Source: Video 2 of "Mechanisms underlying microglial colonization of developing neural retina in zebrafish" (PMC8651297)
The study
Microglia, the resident macrophages of the brain and retina, arise outside the nervous system. The authors use live confocal imaging of transgenic zebrafish embryos, together with genetic perturbations, to study how microglial precursors come to populate the developing retina.

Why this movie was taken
It is part of the basic description of precursors and vessels in untreated embryos. A living Tg[kdrl:EGFP; mfap4:tdTomato-CAAX] embryo is filmed at about 30 h post-fertilization. Green (kdrl:EGFP) marks endothelial cells of blood vessels; magenta (mfap4:tdTomato-CAAX, a membrane-targeted label) marks macrophage-lineage cells, here called microglial precursors. Overlapping signal looks pale or white. The caption calls the vessel a developing superficial ocular blood vessel; the main text cites the movie when discussing hyaloid vessels (those around the lens), so the exact vessel type is unsure. Single panel; scale bar 20 µm. The printed clock runs from 0:00:00 to 0:27:00, read as h:mm:ss (27 min). The frame interval is not stated.

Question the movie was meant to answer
What do microglial precursors do over time, and what relation, if any, do they have to the blood vessel?

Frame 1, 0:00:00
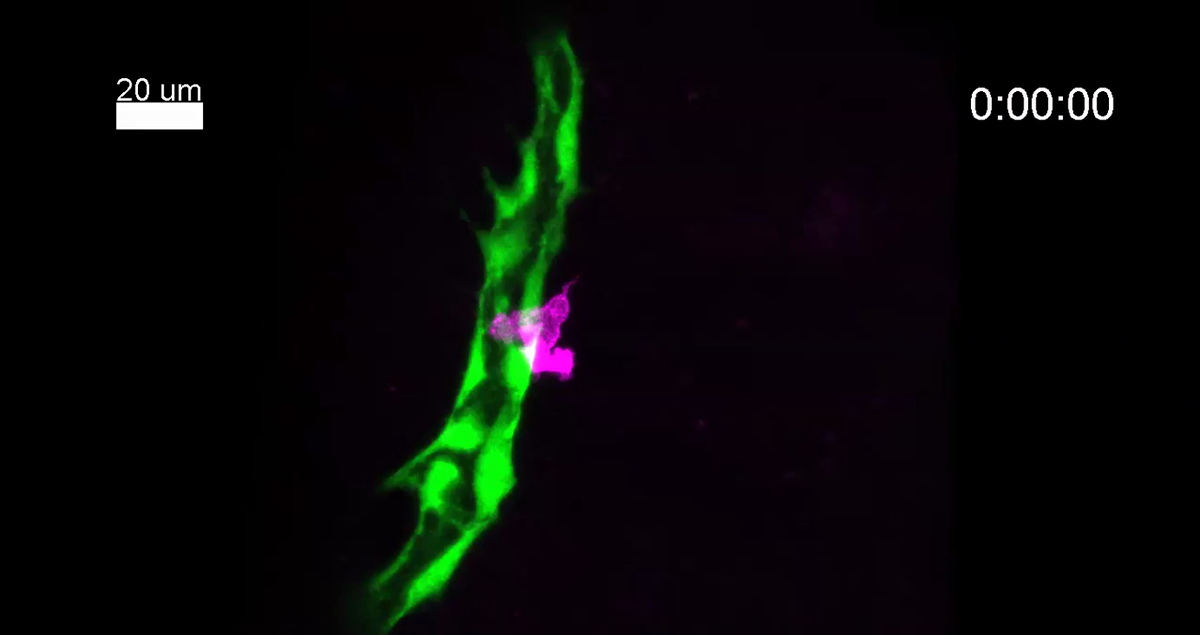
A young ocular blood vessel is still being built here, and at least one microglial precursor is sitting on its wall. The endothelial cells, marked by kdrl:EGFP, form two walls around a darker core that is probably a lumen. Their thick cell bodies still bulge, and they send pointed projections outward, mostly along one flank, as expected of endothelium that is still remodelling.

Work in zebrafish shows that the first microglia descend from primitive macrophages born outside the nervous system, which crawl through tissue by extending and retracting actin-driven protrusions. At about 30 h they are reaching the eye, and a vessel could serve them as a track, a foothold or a source of cues. This movie tests whether contact with the vessel persists and whether the cells travel along it.

The mfap4-labelled membrane already straddles one wall: rounded lobes lie across the vessel, a thin process reaches into the surrounding tissue, and a compact, much brighter part lies just outside. That difference in brightness may mean two touching precursors, or one cell with folded, stacked membrane. Overlap of the two markers suggests close apposition, but in a flattened view it cannot show whether the precursor is on the wall or inside the lumen.

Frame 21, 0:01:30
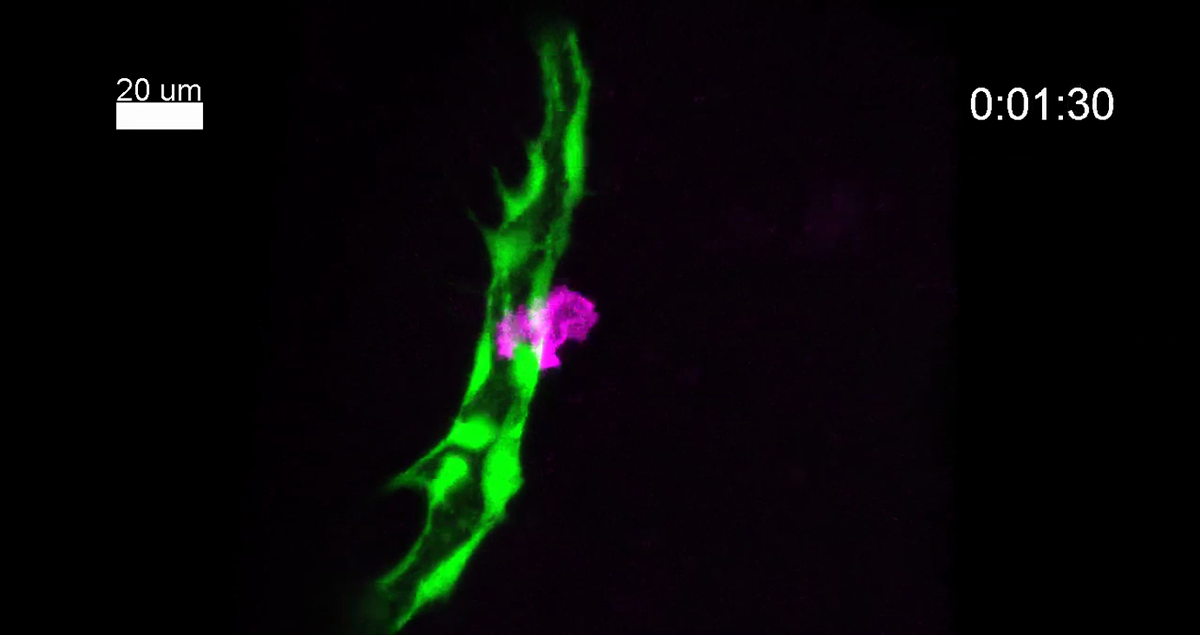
The microglial precursor is reshaping itself while keeping its hold on the vessel. Its thin outer process is gone, and in its place a broad, ruffled lobe about 10 µm across spreads from the wall into the surrounding tissue. The compact, intensely mfap4-labelled part has shrunk to a small wedge against the endothelium. Stacked membrane that unfolds into a thinner sheet would explain both changes, which favours one folded cell over two touching ones, without ruling out a pair.

In other macrophages, such lobes come from branched actin pushing the membrane forward, and this cell is probably probing its surroundings while adhesions anchor it. The change appears as a single step, so its true speed within these 90 s is unresolved.

Part of the cell still overlaps the same stretch of vessel, so it has not yet travelled along it. The endothelial cells keep their shapes and projections; their slight common shift is probably drift of the embryo.

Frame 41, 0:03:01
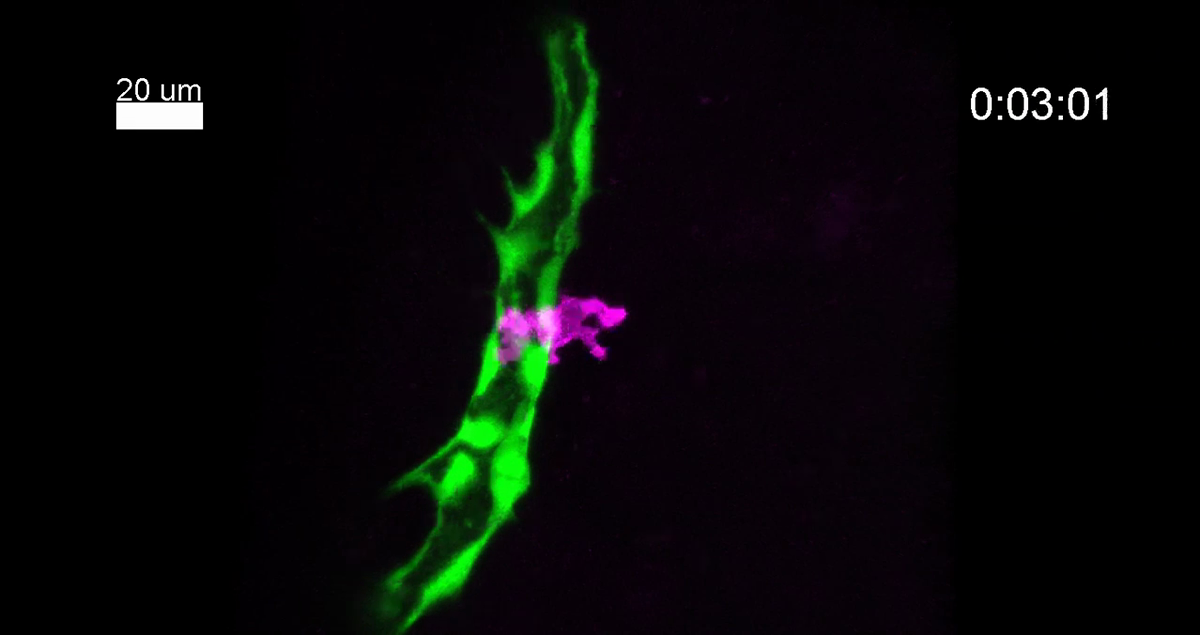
The microglial precursor has replaced its broad exploratory sheet with branched arms, without giving up its hold on the vessel. The ruffled lobe has broken up into two main protrusions with blunt, strongly mfap4-labelled tips. The longer one ends about 15 µm from the wall, a few micrometres beyond the old lobe edge after allowing for drift. The gap between them suggests that part of the sheet withdrew while other parts pushed on. Locally sustained actin assembly beside contracting or collapsing membrane would do this, and the bright tips are probably thickened or folded membrane.

The wedge against the endothelium has shrunk further, and labelled membrane looks continuous from vessel to tips, which again favours one cell. Its other part still spans the vessel at the same level, so this is probing from an anchored position rather than travel along the vessel. The change again arrives in one step, consistent with sampling about every 90 s, so faster cycles would be missed.

Farther along the near wall, toward the branched end, a thick endothelial body is now crossed by a thin EGFP-poor bar. Condensed chromosomes exclude a cytoplasmic marker and look like this in dividing zebrafish endothelium [PMC4610218], so the cell is probably in metaphase, although a border between two cells could look alike.

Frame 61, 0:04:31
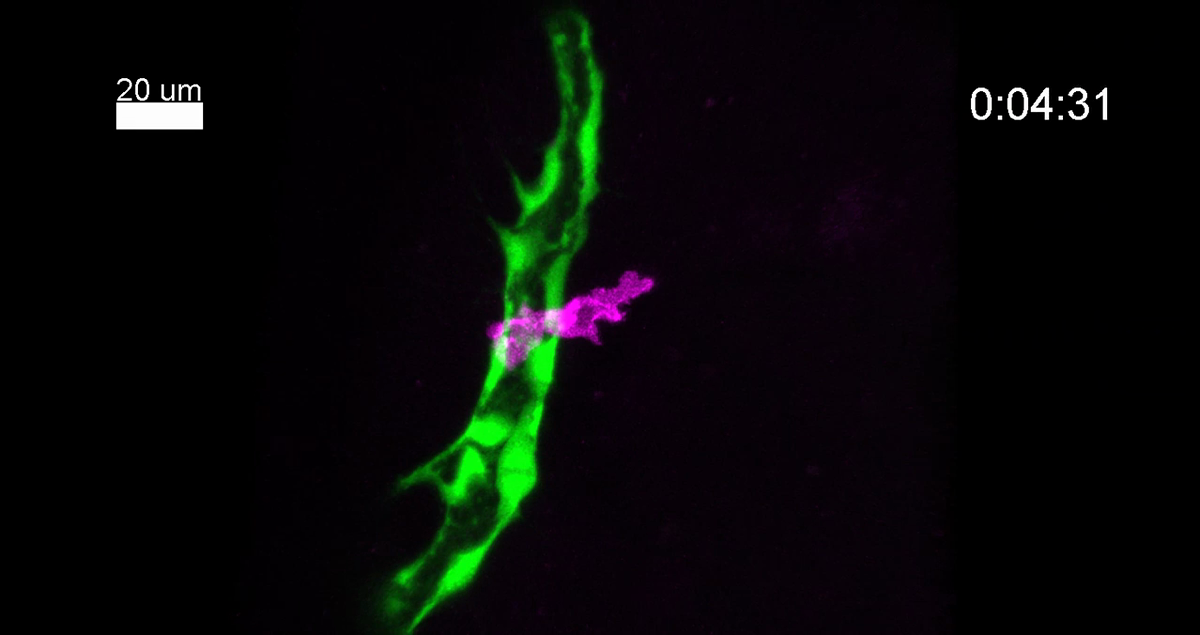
The microglial precursor is stretching across the vessel, pushing out on both flanks at once instead of moving along it. Its longer arm has become a single dominant, lobed protrusion reaching about 22 µm from the wall, some 7 µm further than before, while the second branch has shrunk to a short spur and the wedge against the endothelium is gone. Focusing actin assembly on one front while rivals retract would produce this, and is how macrophages commonly choose a direction, though this arm may still be a probe.

At the other end, mfap4-labelled membrane has spread over the opposite wall and just past it, so the span has grown from about 30 to 40 µm. Membrane beyond both walls argues against a cell confined to the lumen. It probably drapes over the outer surface, although passage through the wall is not excluded. A narrow bridge at the near wall joins the two parts, consistent with one cell.

The EGFP-poor bar across the thick endothelial body on the near wall has sharpened and runs from side to side across the cell. It stays a single transverse plate, as expected while chromosomes are held at the metaphase equator.

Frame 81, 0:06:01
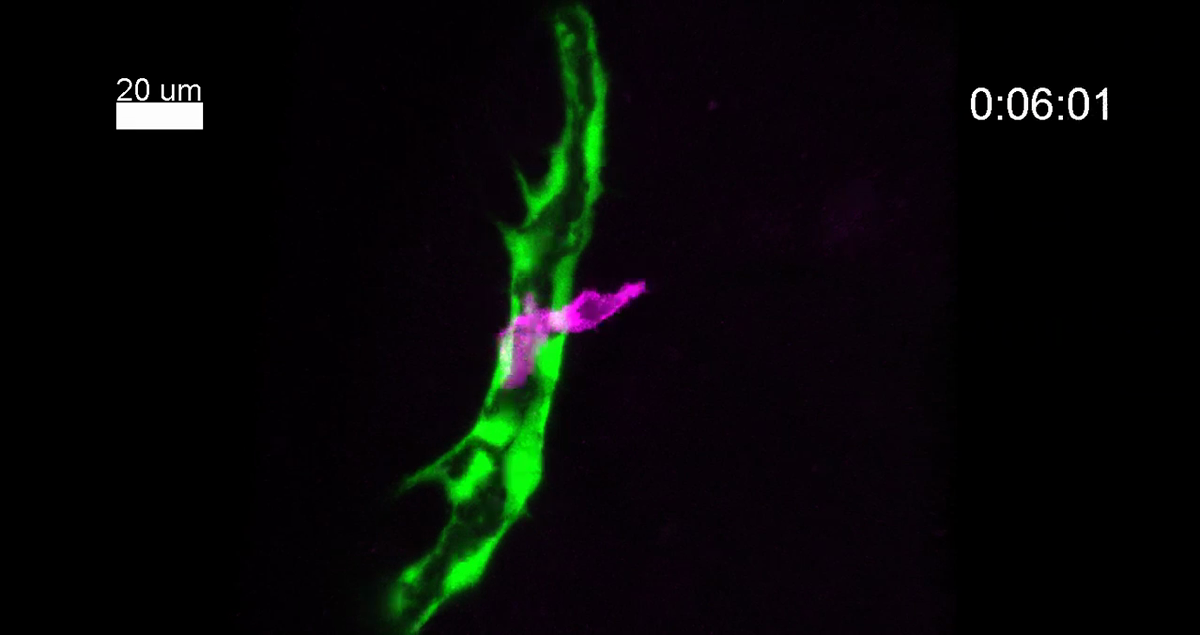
The microglial precursor is shifting its effort from reaching across the vessel to spreading along it. The outward arm has lost its ruffles and side spur, becoming a smooth, tapered process that now ends about 17 µm from the wall instead of 22. Actin assembly at its front has probably slowed while contraction draws the membrane in, so the arm looks more like a withdrawn probe, or the start of a trailing tail, than a chosen direction of travel.

Meanwhile the mfap4-labelled part over the vessel has lengthened along the vessel axis from about 14 to 21 µm, adding a few micrometres at both ends beyond drift, and the membrane overhanging the far wall has drawn back. Adhesion to the endothelium or its matrix could guide this alignment, but whether the new lobe lies over the wall or in the lumen remains unresolved. The narrow bridge persists, so the cell has reoriented without yet migrating.

In the thick endothelial body, the single EGFP-poor bar has given way to two fainter bands about 6 µm apart along the vessel. This fits anaphase, with sister chromosomes pulled toward opposite poles, and makes a fixed border between two cells less likely.

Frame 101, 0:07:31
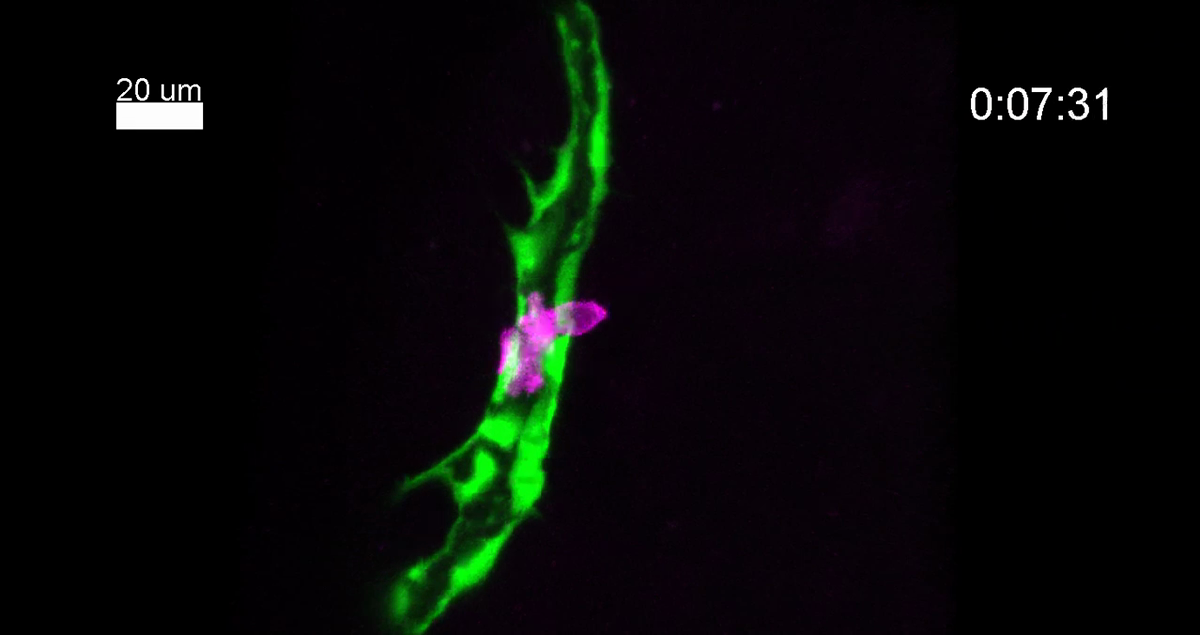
The microglial precursor is pulling its outward arm back and gathering itself onto the vessel. The arm now ends about 7 to 8 µm from the wall instead of 17, and the thin tapered process has become a short, blunt, rounded lobe. Actomyosin contraction with loss of tip adhesions would shorten it this way. The retraction continues the earlier decline, so the arm was not the chosen direction of travel; a failed probe and a tail being drawn in remain equally possible.

As the arm shortens, the part over the vessel becomes more strongly mfap4-labelled and fills in beside the former narrow bridge, whose outline broadens. Membrane and cytoplasm are probably flowing back through the bridge, which further supports one connected cell. Its ends have moved along the vessel by only about 2 µm, so this is consolidation rather than migration. Some membrane again edges past the far wall, while lumen versus outer surface stays unresolved.

The thick endothelial body is dividing: its two EGFP-poor bands have moved to about 10 µm apart, and its waist midway between them has narrowed from about 7 to 6 µm. Separation of the chromosome sets followed by a furrow between them is the order expected of late anaphase and early cytokinesis.

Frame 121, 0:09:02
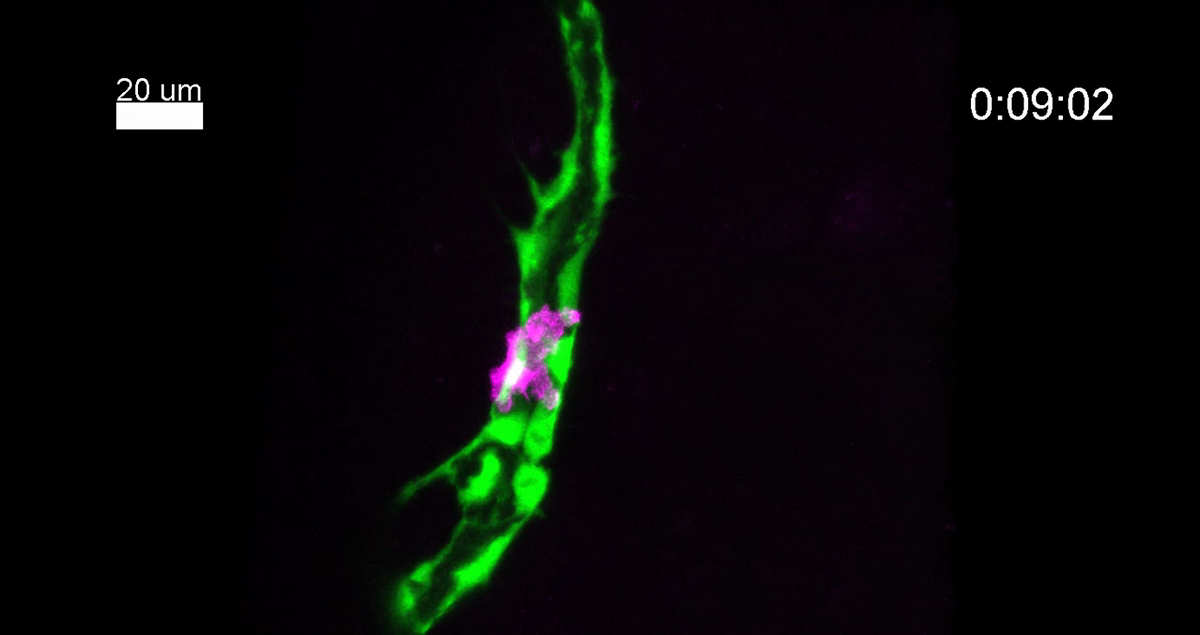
The microglial precursor has drawn its outward arm almost completely in and now lies compactly on the vessel, with new short protrusions spreading over the endothelium. Only a small knob remains at the near wall where the arm stood 7 to 8 µm out. The arm's absorption into the main body further supports one cell, and contraction probably recovered its membrane for reuse.

The ruffled mfap4-labelled membrane now overhangs the far wall by a few micrometres, and two blunt lobes point along the vessel toward its branched end, one near each wall. Both ends have shifted that way by about 3 to 4 µm at nearly constant length, perhaps a first small step of travel. The strongest overlap with kdrl:EGFP runs lengthwise on the far wall, suggesting broader apposition there but not showing which side of the wall the cell occupies.

Farther along the near wall, the dividing endothelial cell has pinched nearly in two. A waist only about 2 µm wide separates two rounded bodies, each with its own EGFP-poor chromosome mass. The contractile ring has cut across the vessel's long axis, so the daughters lie one behind the other in the wall.

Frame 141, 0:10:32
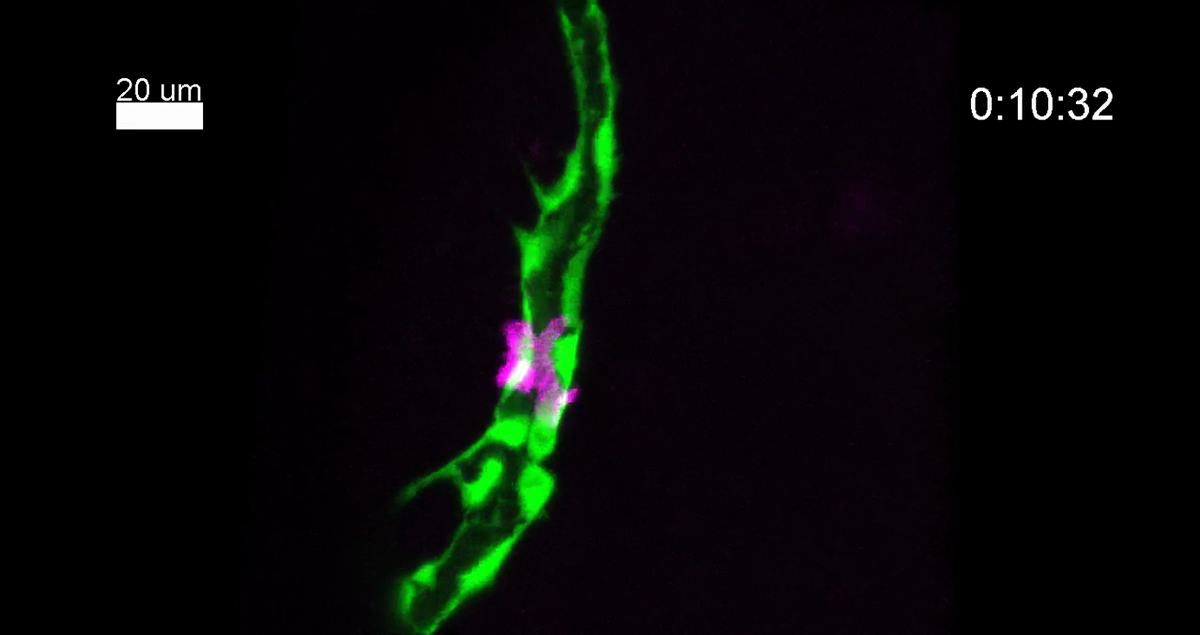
The microglial precursor is redistributing itself along the vessel, gripping both walls and letting one lobe advance while its partner withdraws. The lobe on the near wall has extended about 3 to 4 µm toward the branched end, with a new patch of strong overlap with kdrl:EGFP, while the matching lobe on the far wall has pulled back by a similar amount. Adhesion to the endothelium or its matrix probably stabilizes the winning lobe.

The knob left by the outward arm is gone. The rear mass over the vessel core has thinned and split into two short arms, making the cell roughly X-shaped, as expected if membrane flows out of the rear. The rear edge has also moved about 3 µm the same way, so the cell is creeping along the vessel even though its lobes compete.

Membrane still overhangs the far wall by about 5 µm, and a new spike pokes about 2 µm past the near wall, so at least part of the cell is probably outside the vessel. The endothelial daughters just ahead remain rounded and joined by a waist about 2 µm wide, probably the bridge that persists before abscission; their chromosome masses stay about 10 µm apart.

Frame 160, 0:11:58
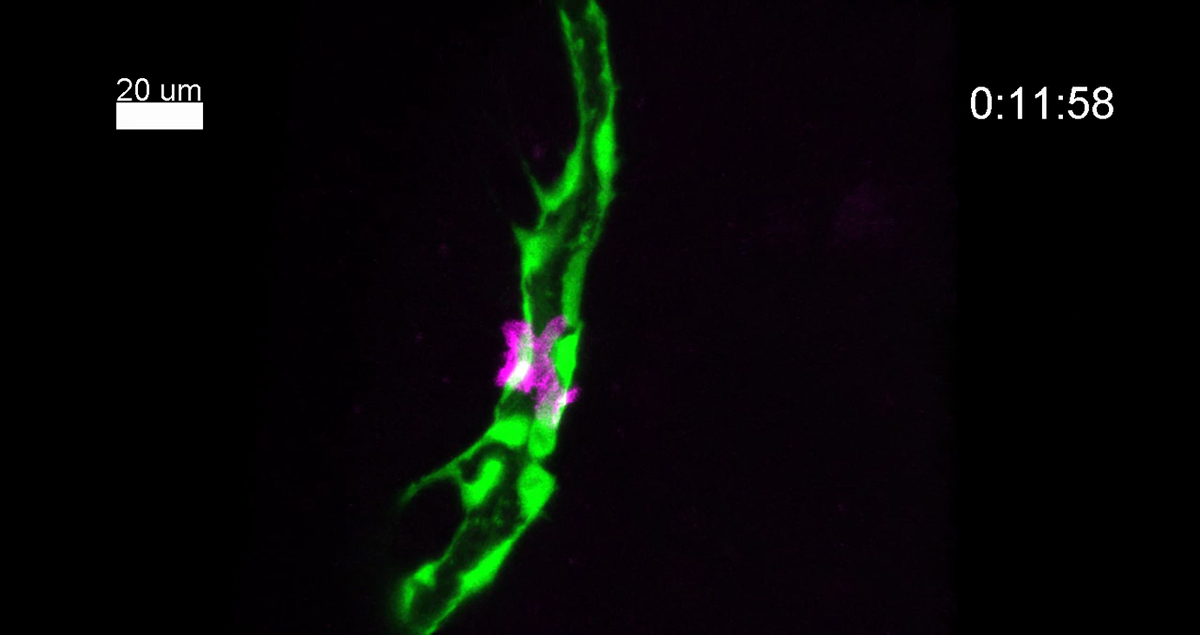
The microglial precursor shows no visible change here: it keeps the same X shape, with the same hold on both vessel walls, the same membrane overhanging the far wall and the same small spike past the near wall. The endothelial cells and their constriction are unchanged too.

This should not be read as a pause. The cell has reshaped in every earlier step of about 90 s, and the next step would be due just after this frame, so the display is probably still holding the same acquired image. The interval therefore cannot show whether the near-wall lobe is still advancing or has stabilized, and it adds no evidence for or against travel along the vessel.

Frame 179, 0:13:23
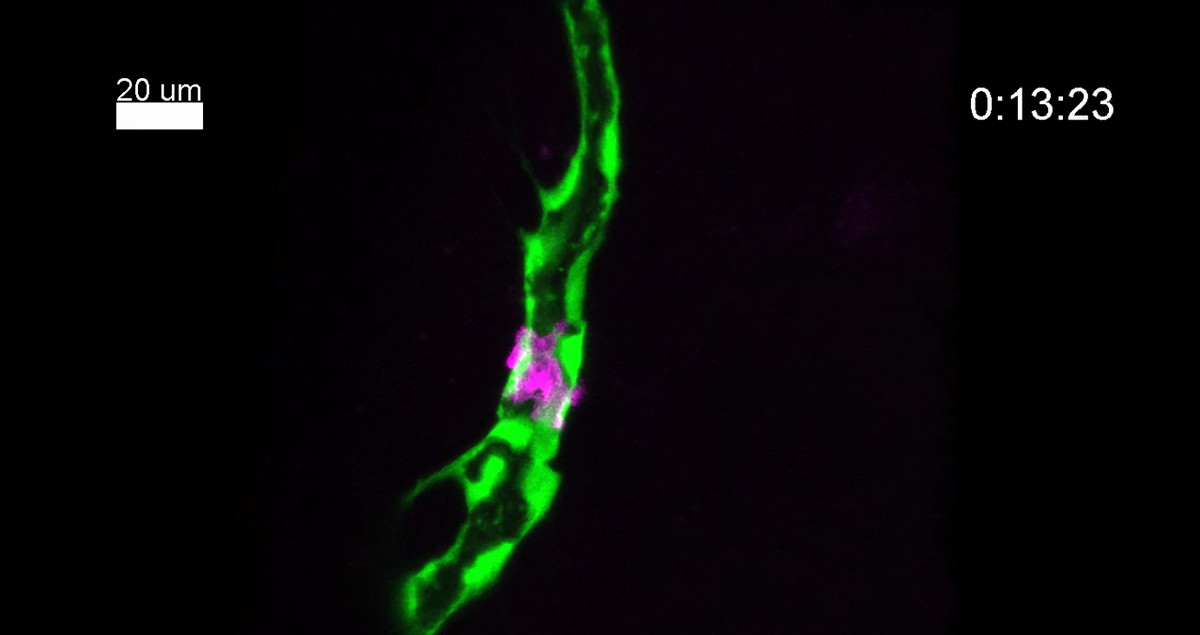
The microglial precursor is gathering itself back over the vessel instead of following its near-wall lobe toward the branched end. Membrane overhanging the far wall has drawn in from about 5 to 3 µm, while the narrow waist of the X has filled with a broad, strongly mfap4-labelled mass over the vessel core. Contraction of the far-side lobe probably returned membrane and cytoplasm to the cell body, although folding or tilting could also brighten it.

The near-wall lobe holds its place with no clear advance beyond drift, its overlap with kdrl:EGFP now narrowed to a strip along the wall. It therefore looks more like an anchor than a leading front, and the earlier shift has not become sustained travel. A small knob still protrudes past the near wall, so the cell is probably not wholly luminal.

The two endothelial daughters are leaving mitosis. The waist between them has rebroadened to about 4 µm, and their EGFP-poor chromosome masses have become broad and faint. Decondensing chromosomes and nuclei that readmit EGFP would explain the fading, while the daughters' relaxation and respreading, with new contact where they were pinched, would explain the shallower cleft.

